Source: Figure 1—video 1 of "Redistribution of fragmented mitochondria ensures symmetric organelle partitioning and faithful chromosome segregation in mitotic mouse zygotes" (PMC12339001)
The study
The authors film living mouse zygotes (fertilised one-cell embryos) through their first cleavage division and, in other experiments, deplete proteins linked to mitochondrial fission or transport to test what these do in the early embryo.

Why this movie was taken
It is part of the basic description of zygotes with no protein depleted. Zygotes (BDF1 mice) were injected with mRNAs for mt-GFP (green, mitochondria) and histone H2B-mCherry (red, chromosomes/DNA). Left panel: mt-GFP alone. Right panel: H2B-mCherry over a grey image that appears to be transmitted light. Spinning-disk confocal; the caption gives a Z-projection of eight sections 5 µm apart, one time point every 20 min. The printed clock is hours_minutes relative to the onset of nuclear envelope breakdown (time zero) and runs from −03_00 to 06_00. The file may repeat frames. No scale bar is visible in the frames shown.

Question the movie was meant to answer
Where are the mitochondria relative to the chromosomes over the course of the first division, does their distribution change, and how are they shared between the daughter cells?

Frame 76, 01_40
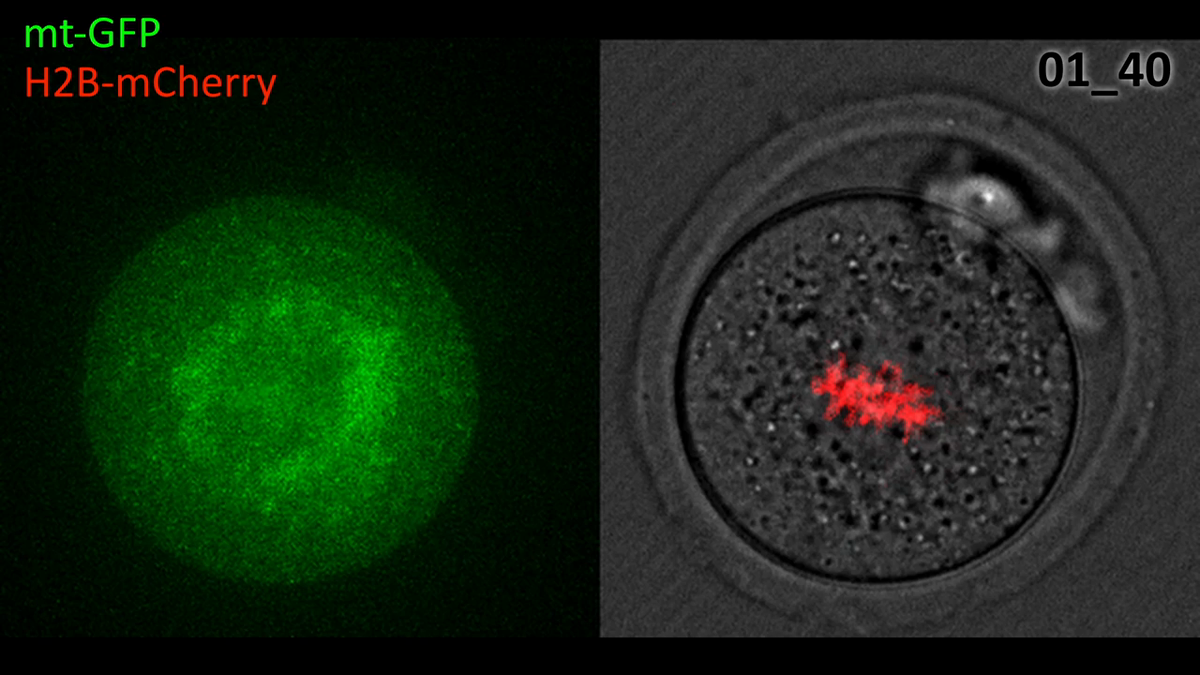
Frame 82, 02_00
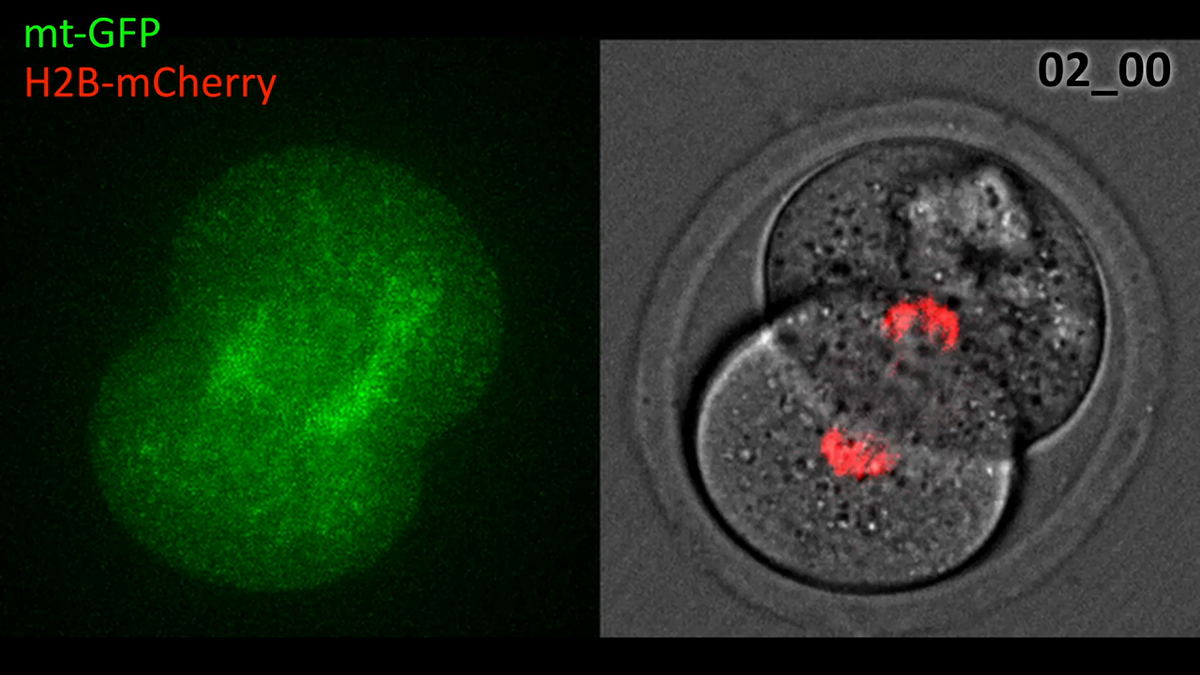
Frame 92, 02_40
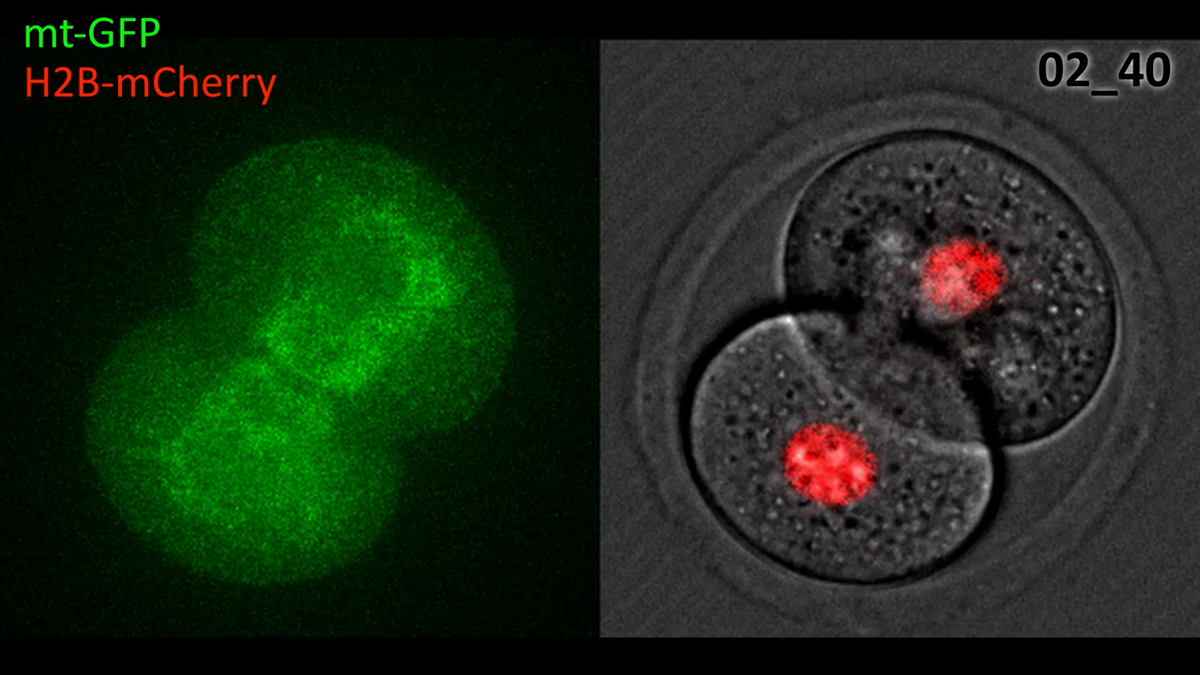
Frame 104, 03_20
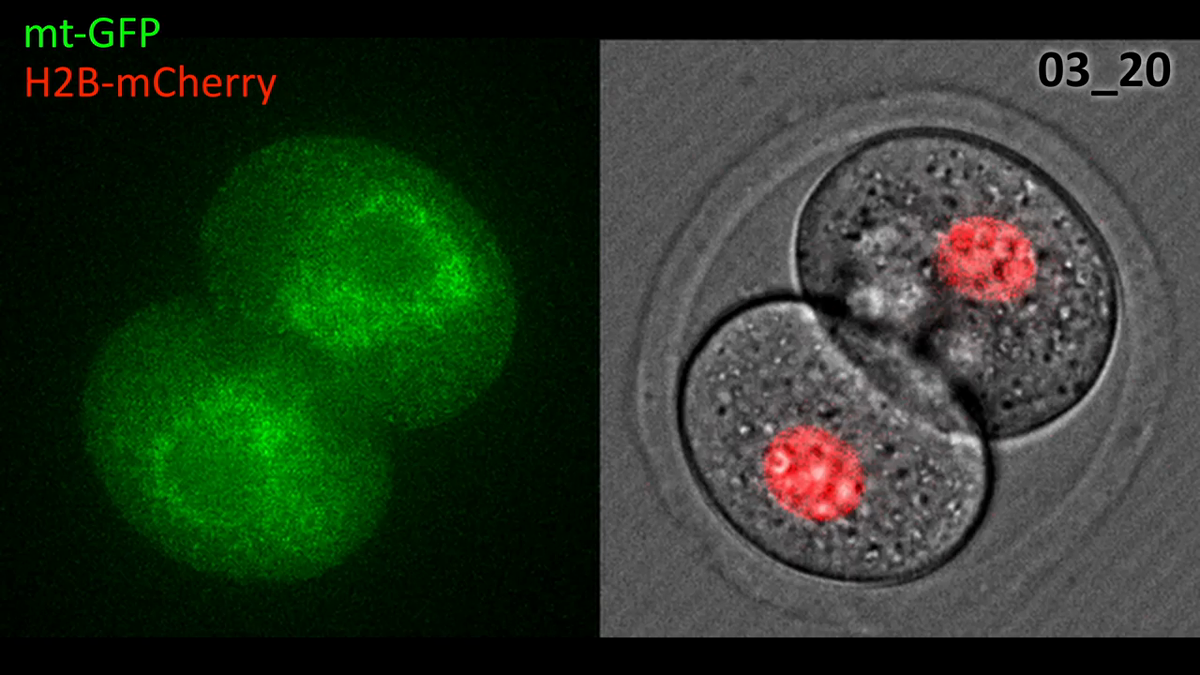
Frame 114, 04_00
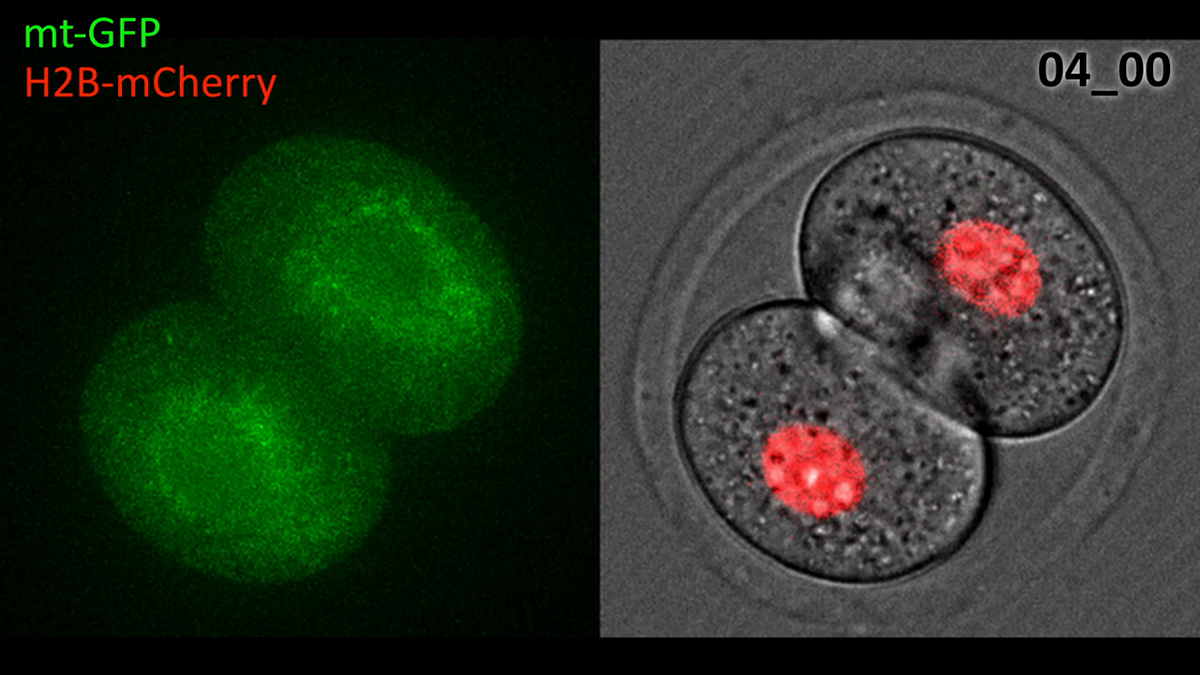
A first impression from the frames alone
The daughters receive similar projected mt-GFP but differently packaged mitochondria. Frames: at 02_00 two dense mt-GFP bands flank the midzone, the stronger one reaching farther into the daughter on the polar-body side. At 02_40 that daughter holds most of the tight clumps, which at 03_20 form an uneven ring with dense patches, while its sibling is diffuse and then shows a single cap. Earlier measurements put total projected mt-GFP close to the ratio of cell areas. Inference: the furrow may share mitochondrial mass evenly while splitting the clustered, spindle-associated pool and the dispersed pool unevenly. If these pools differ in membrane potential, mtDNA state or ER contact, sisters could differ transiently in quality without differing in quantity. The difference largely evens out by 06_00, which raises the question of whether embryos actively correct it.

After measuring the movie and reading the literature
Sister cells briefly differ in densest mitochondrial clumps
For about an hour after this one mouse egg's first division, one daughter shows more of the very densest mitochondrial clumps although both have similar mitochondrial signal for their size; this is what an off-centre shell cut in two would give, and it carries no sign of a difference in mitochondrial quality.

What cannot be tested comes first: there is no full 3D stack and no reporter of mitochondrial function, and only two unperturbed embryos could be measured.

As a mouse zygote divides, its mitochondria form a shell round the spindle and the furrow cuts it in two. The first reader saw even mass but unequal clumps. In this one embryo, projected mt-GFP does follow area (upper share 0.516 of signal for 0.523 of area at 02_00). The densest clumps, above 1.5 times the mean, are more abundant in the polar-body-side daughter at 5 of 5 time points from 02_00 to 03_20, for instance 0.118 v 0.058 at 02_20, and the gap nearly closes by 03_40.

The daughters overlap in the projection, and 71% of bright pixels at 02_00 and 32% at 02_40 lie where ownership cannot be told. I first blamed overlap for the finding. A wider exclusion zone did not remove the densest-clump excess (5 of 5), so overlap exaggerates it but is not the whole cause. Against a broad imbalance, clumps above 1.3 times the mean are equal or more abundant in the lower daughter until 03_00, and clustered signal shares are similar (0.34/0.31 at 02_20). The stack also spans about 35 um of a roughly 69 um cell, so depth may contribute.

An ordinary cause suffices. The shell is already lopsided at metaphase: cuts through the chromosomes give a two-fold difference or more at 78-81% of in-plane angles, at 4 of 4 time points. Unevenness appears in 3 of 3 other embryos, one unperturbed (low contrast), one Myo19-depleted (reversed at 1.5x at 2 of 7 time points) and one Drp1-depleted with a far stronger bias (0.023/0.217). Evening-out is not general: the Myo19 gap widens, and in this movie clumps above 1.3x are 0.183/0.103 at 06_00. Nothing points to active correction.

The source paper measures angular unevenness of the shell in controls, and its control stills show unequal clumping, but it does not compare clumps per sister. Its control sisters are close in mtDNA, ATP and ER calcium, and TMRM is fairly even in PMC9619047, though at later times. What is seen is a brief projected difference in peak clumping; its 3D reality, cause and consequence are untested. I score it low, as a small case of a known kind.

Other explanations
RIVAL 1: Pure projection artefact (overlap plus depth), clustered pools equal in 3D. For: 71/45/32% of bright pixels unassignable; incomplete z coverage; 1.3x measure equal or reversed. Against: excess outside a widened overlap, 5 of 5. About 20%.

RIVAL 2: Sisters out of phase, the upper leaving telophase later and keeping its clumps longer. For: smaller projected upper nucleus at 02_40 (4,001/5,510 px) and 03_00 (5,392/6,811), equal by 04_00 (7,173/7,245). Against: integrated H2B also differs (5.54/8.98 at 02_40), pointing to depth or focus; chromatin areas are matched at 02_00 and 02_20 (1,966/2,021; 3,110/3,348); the clump bias precedes cleavage. About 8%.

RIVAL 3: Sisters differ in mitochondrial quality or actively correct the difference. For: no evidence in this movie. Against: control sisters have mtDNA ratios near 1.2, ATP ratios near 1.01 (n=13 each, read by eye) and no significant ER-calcium difference (n=31); TMRM fairly even between sisters in PMC9619047. These are later 2-cell data and do not exclude a difference under an hour. Redispersal is general (source Fig. 1B, 12 embryos), so correction is not needed. About 2%.

RIVAL 4: Display scaling, compression or frame repeats. Both daughters share each frame's scaling. Under 1% as sole cause.

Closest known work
Nearest: PMC12339001 (source, opened). Same: even totals, perispindle shell, measurable angular non-uniformity in controls, redispersal; strongly unequal clump inheritance after Drp1 loss. Left as new: only the per-sister comparison of densest clumps in a control embryo, a small variant of what it measures.

PMC9619047 (opened): control zygotes gather mitochondria round pronuclei and spindle; TMRM intensity fairly even between sisters even with heavy clumping in Miro1 knockout. Differs: parthenotes, no clustered-pool measure.

PMC11076292 (passages opened): HeLa; argues that mitochondrial sub-populations must be dispersed before cytokinesis for truly symmetric division, the general form of the reader's idea. Differs: somatic cells, actin wave.

PMC11741683 (opened for 'mitochondri'): two-cell sisters differ from the start; no mitochondrial partition data in the matches. PMC9337984 (opened for 'mitochondri', no match): polar-body-side blastomere differs. PMC12706016 (abstract only): unequal mitochondrial amounts between sisters in chick neurogenesis.

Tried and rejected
My first reading, 'mainly an overlap artefact': narrowed, because the densest-clump excess survives a 30 px wider exclusion zone. Pooled bright-pixel count over whole cells: rejected, up to 71% lies in the overlap. Single threshold: replaced by a 1.2-1.8x scan, which showed the answer changes with threshold. CV and Gini: upper slightly higher (0.36/0.31 and 0.20/0.17 at 02_20), too small to carry a claim. Nuclear size as phase marker: confounded by depth. Drp1 ellipse fits at 02_00 and from 03_00: poor or failed, not used. Side rule, 3D volume and potential: not testable with these files.

